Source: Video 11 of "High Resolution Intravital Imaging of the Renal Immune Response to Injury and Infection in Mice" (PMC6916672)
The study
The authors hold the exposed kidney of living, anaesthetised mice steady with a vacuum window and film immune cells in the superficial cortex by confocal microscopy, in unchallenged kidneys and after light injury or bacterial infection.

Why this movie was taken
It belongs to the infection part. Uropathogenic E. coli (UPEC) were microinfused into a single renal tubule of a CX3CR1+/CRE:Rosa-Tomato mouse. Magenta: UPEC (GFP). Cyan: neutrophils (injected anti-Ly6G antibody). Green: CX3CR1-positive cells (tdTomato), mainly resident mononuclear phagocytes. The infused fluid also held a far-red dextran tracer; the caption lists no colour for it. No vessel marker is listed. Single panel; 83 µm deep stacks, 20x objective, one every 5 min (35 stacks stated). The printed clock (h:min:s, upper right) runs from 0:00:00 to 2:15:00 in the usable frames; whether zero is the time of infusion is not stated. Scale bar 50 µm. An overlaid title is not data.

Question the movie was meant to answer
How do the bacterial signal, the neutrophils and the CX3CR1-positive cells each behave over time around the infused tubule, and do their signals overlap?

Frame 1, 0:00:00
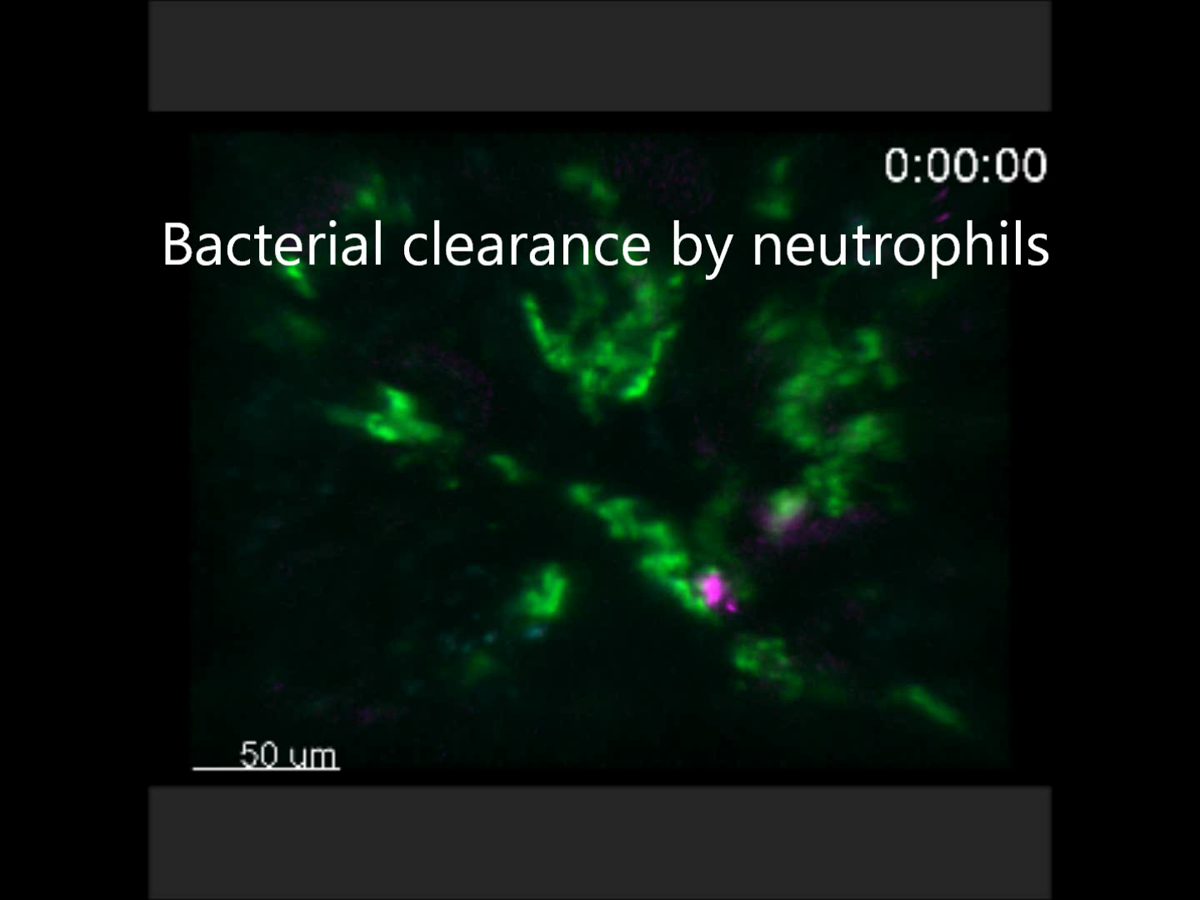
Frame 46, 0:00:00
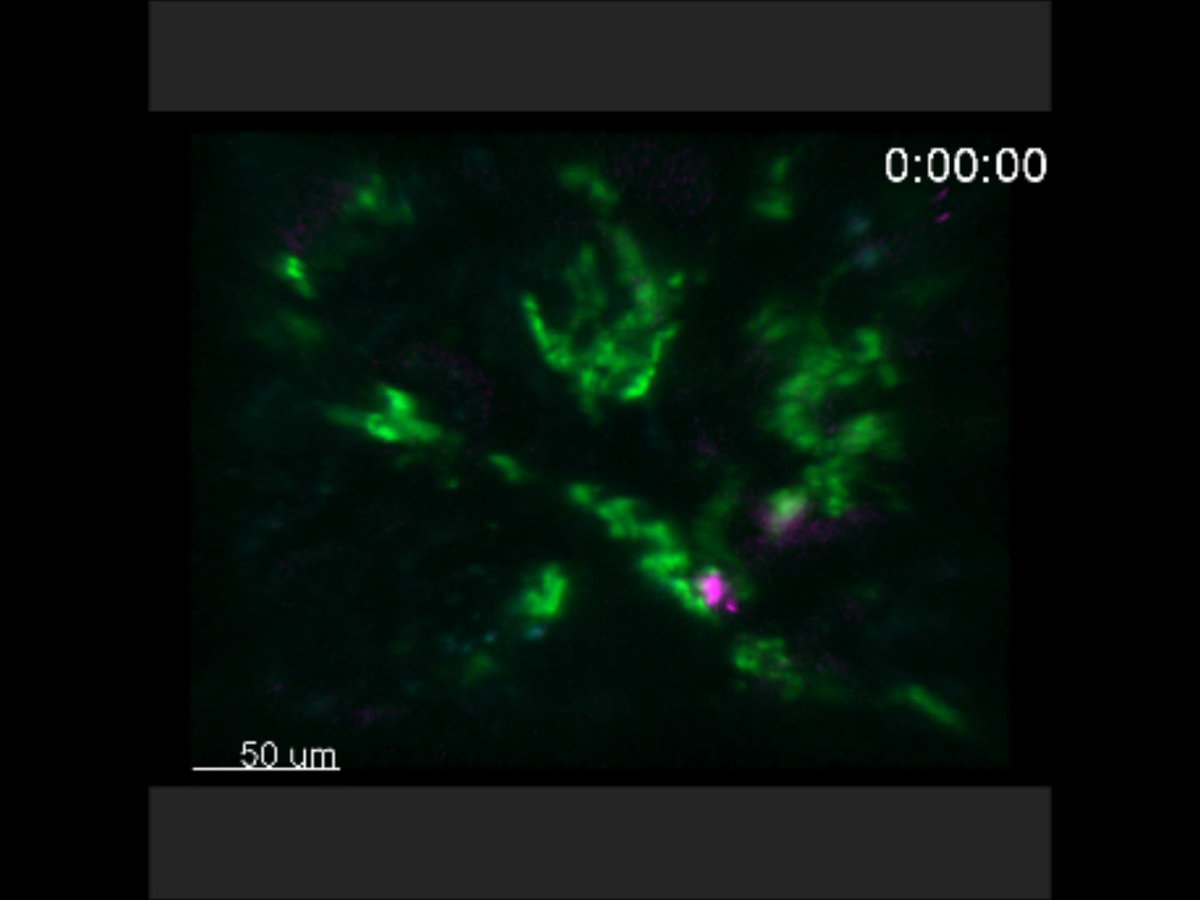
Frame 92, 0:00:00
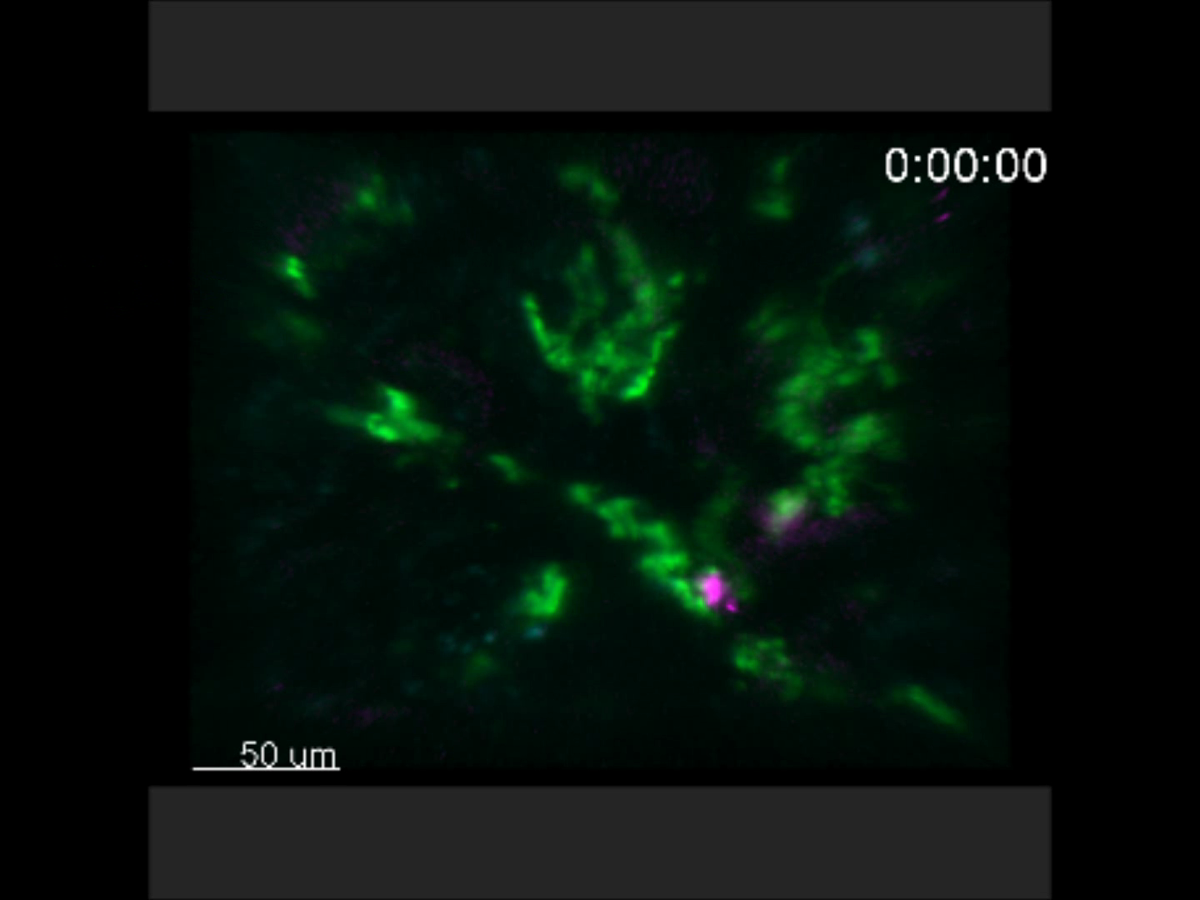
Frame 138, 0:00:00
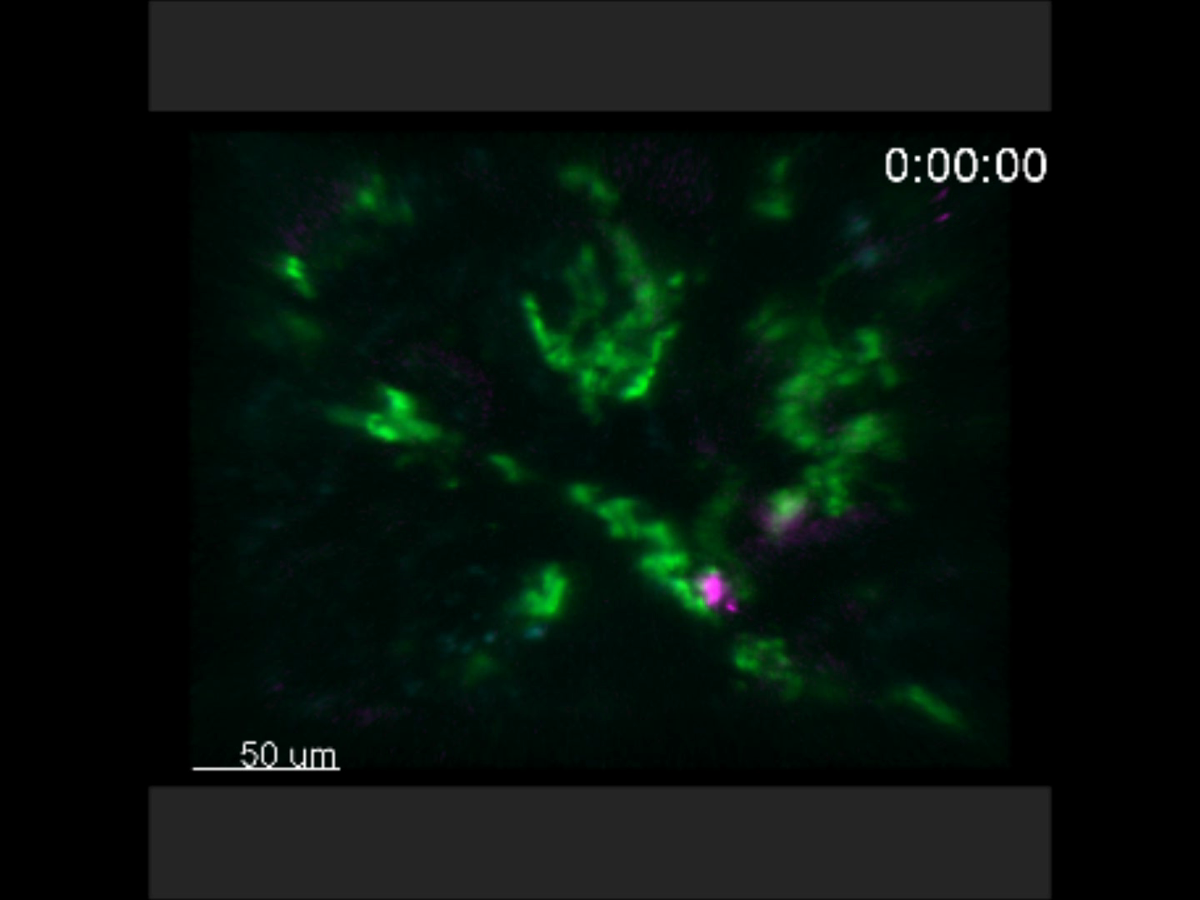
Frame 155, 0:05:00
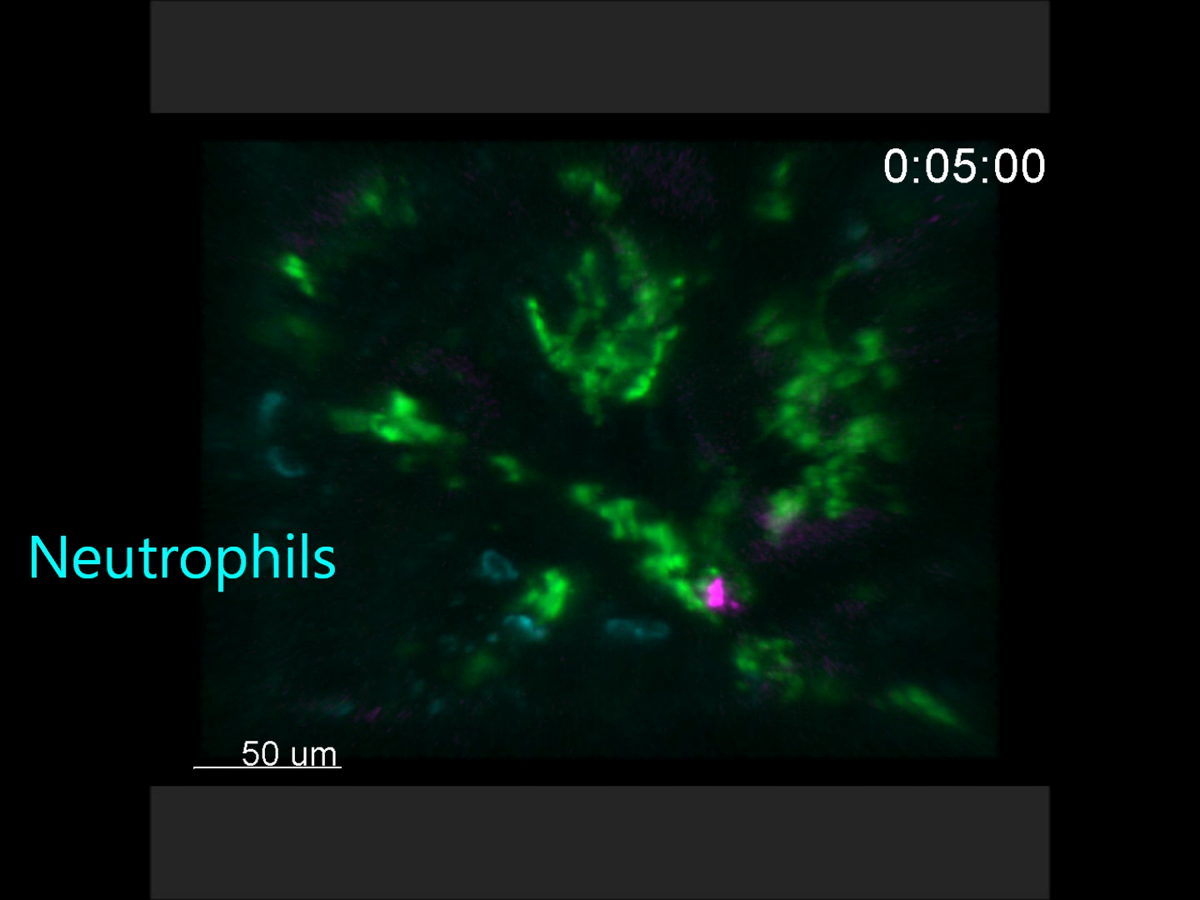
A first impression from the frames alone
A CX3CR1-positive patch beside the infection seems to fade as neutrophils gather, near where the satellite UPEC later settle. Seen at contact-sheet resolution: the patch is clear from 0:00 to about 0:30, weak by 0:40-0:50, and not obvious from about 1:10. Neutrophils and then the UPEC satellites occupy that area. The chain on the other side of the focus keeps its signal. This would be a local exception to the reading that the resident network does not change. Inference: the phagocyte may have died, retracted or migrated, or been displaced by swarming neutrophils. If it had taken up bacteria and then died, the satellites could be its released or retained cargo; this is speculative. Depth change is a serious alternative, because the outlying CX3CR1-positive cell farther along dims and later brightens again.

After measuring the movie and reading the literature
One immune-cell patch fades beside kidney infection
In one film of a living infected mouse kidney, 1 of 28 measured patches of resident immune cells, about 31 µm from the bacteria, lost nearly all its fluorescence within about 70 minutes while neutrophils gathered nearby; why it did so was not tested.

Two limits come first. No death dye, single z-slices or neutrophil depletion exist for this movie, and the unchallenged-kidney movies were not opened, so the ordinary rate of such losses is unknown. What follows is what is seen; death and its cause are untested.

The source paper describes resident CX3CR1-positive phagocytes as a network not affected by infection. One patch is a local exception. At the start, a lobed patch about 25 µm across sits 31 µm from the UPEC focus, away from the main phagocyte chain. As the first neutrophils touch it at 10-15 min its signal roughly halves, partly through masking: cyan-free pixels fall less. It holds near 0.54 to 45 min, then collapses to 0.15 by 70 min and ends at 0.11, within noise of empty tissue. The bacterial focus is then still near its starting brightness.

Of 28 CX3CR1 regions this one lost the most. A dim strand by the focus fell to 0.20, and the other 26 kept 0.47 or more. The outlying cell dims only while wholly covered by a neutrophil and recovers five minutes later. Figure 8, a different rendering, shows the patch at Start and not from 90 min, unlabelled.

In a second recording, Video 10, 1 of 62 regions fell below 0.3: an L-shaped cell against bright bacteria, dropping from 0.83 to 0.39 in ten minutes. Video 9 shows no neutrophil on it. Two single cases in two infected-tubule recordings are suggestive, not a rate; whether they come from different animals was not established.

Some measurements go against a simple story. The chain end touching the bacteria kept 0.50, so closeness to bacteria does not predict loss. Several regions halve, so some general fading exists. The patch's likeness to its starting shape is irregular while neutrophils cross it. In the sterile-injury movie a process also becomes beaded, so phagocyte change is not specific to infection.

The likeliest reading remains death or rupture, at about 45%. UPEC kills mouse macrophages in culture, and inflammation disrupts macrophage layers in lymph nodes. Retraction, migration and loss of reporter are real alternatives. The idea that the satellite bacteria are cargo of the lost patch is disfavoured: a magenta spot stands at the edge of the focus at 45 min, while the patch is still there, and spots lie further out later.

So: a real, local, unreported exception, visible but unmarked in the paper's own figure. Slice-by-slice stacks with a death dye and uninfected controls would settle it.

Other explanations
1. Retraction or migration away, about 25%. For: these cells move their processes (Video 8 and 10 crops show shape change), and a 5 min interval could miss a move. Against: no matching new tdTomato appears nearby (wider zone falls to 0.20); lobes remain recognisable in place to about 50 min.
2. Quenching or digestion of tdTomato, or engulfment by neutrophils, about 12%. Not separable here; no lasting green inside cyan cells was seen by eye.
3. Depth shift, about 10%. For: only a projection is available. Against: 83 µm stacks; the outlying cell and chain keep signal; Figure 8, a differently rendered view of the same data, also loses it.
4. Masking by cyan or an unmixing error, about 5% as the full cause, though it exaggerates the 10-40 min dip. Against: cyan-free pixels end at 0.09, while the fully covered outlying cell recovers within 5 min.
5. Bleaching or display scaling, about 3%. For: several regions halve. Against: 26 of 28 keep at least 0.47 and some brighten.
6. Satellite UPEC as cargo of the patch: disfavoured. A magenta spot is at the focus edge (749,614) at 45 min, then spots at (776,621) at 55, (805,637) at 80, about (820,637) later; patch red stays 5-9 above background. That these are the same spot is inferred; between 60 and 75 min the search returned only the focus edge.

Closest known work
Nearest opened: PMC6413714, review: neutrophil or NK recruitment appears to interrupt the lymph-node sinus macrophage layer, mechanism unclear; influenza vaccine causes macrophage necrosis independent of neutrophils. Same: resident macrophages lost locally in inflammation. Differs: lymph node, other stimuli.
PMC5989160 (opened): UPEC CFT073 rapidly kills mouse and human macrophages, largely through hemolysin. Same: pathogen type. Differs: culture.
PMC6916672 (opened): source, same data; reports network stability.
PMC3365896, PMC4810136, PMC3044688: search abstracts only, not opened.
A Toxoplasma lymph-node neutrophil-swarm paper recalled from memory could not be read and stays a lead.
Left as new: live sight of one resident kidney phagocyte patch disappearing near UPEC, with one like case.

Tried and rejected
Global fading, drift, repeated frames and neutrophil masking as the full cause. The outlying cell's dimming, offered as a sign of depth change, coincides with neutrophil overlap. Satellites as cargo of the patch: disfavoured. The earlier idea that the phagocytes closest to bacteria are selectively lost is dropped: the chain end at the focus keeps 0.50. Video 8 low regions inspected and not counted. Two further low Video 10 regions (722,513 and 610,521) look like tracer-coloured tubule. Searches for live imaging of kidney phagocyte loss in pyelonephritis found none in the results returned.

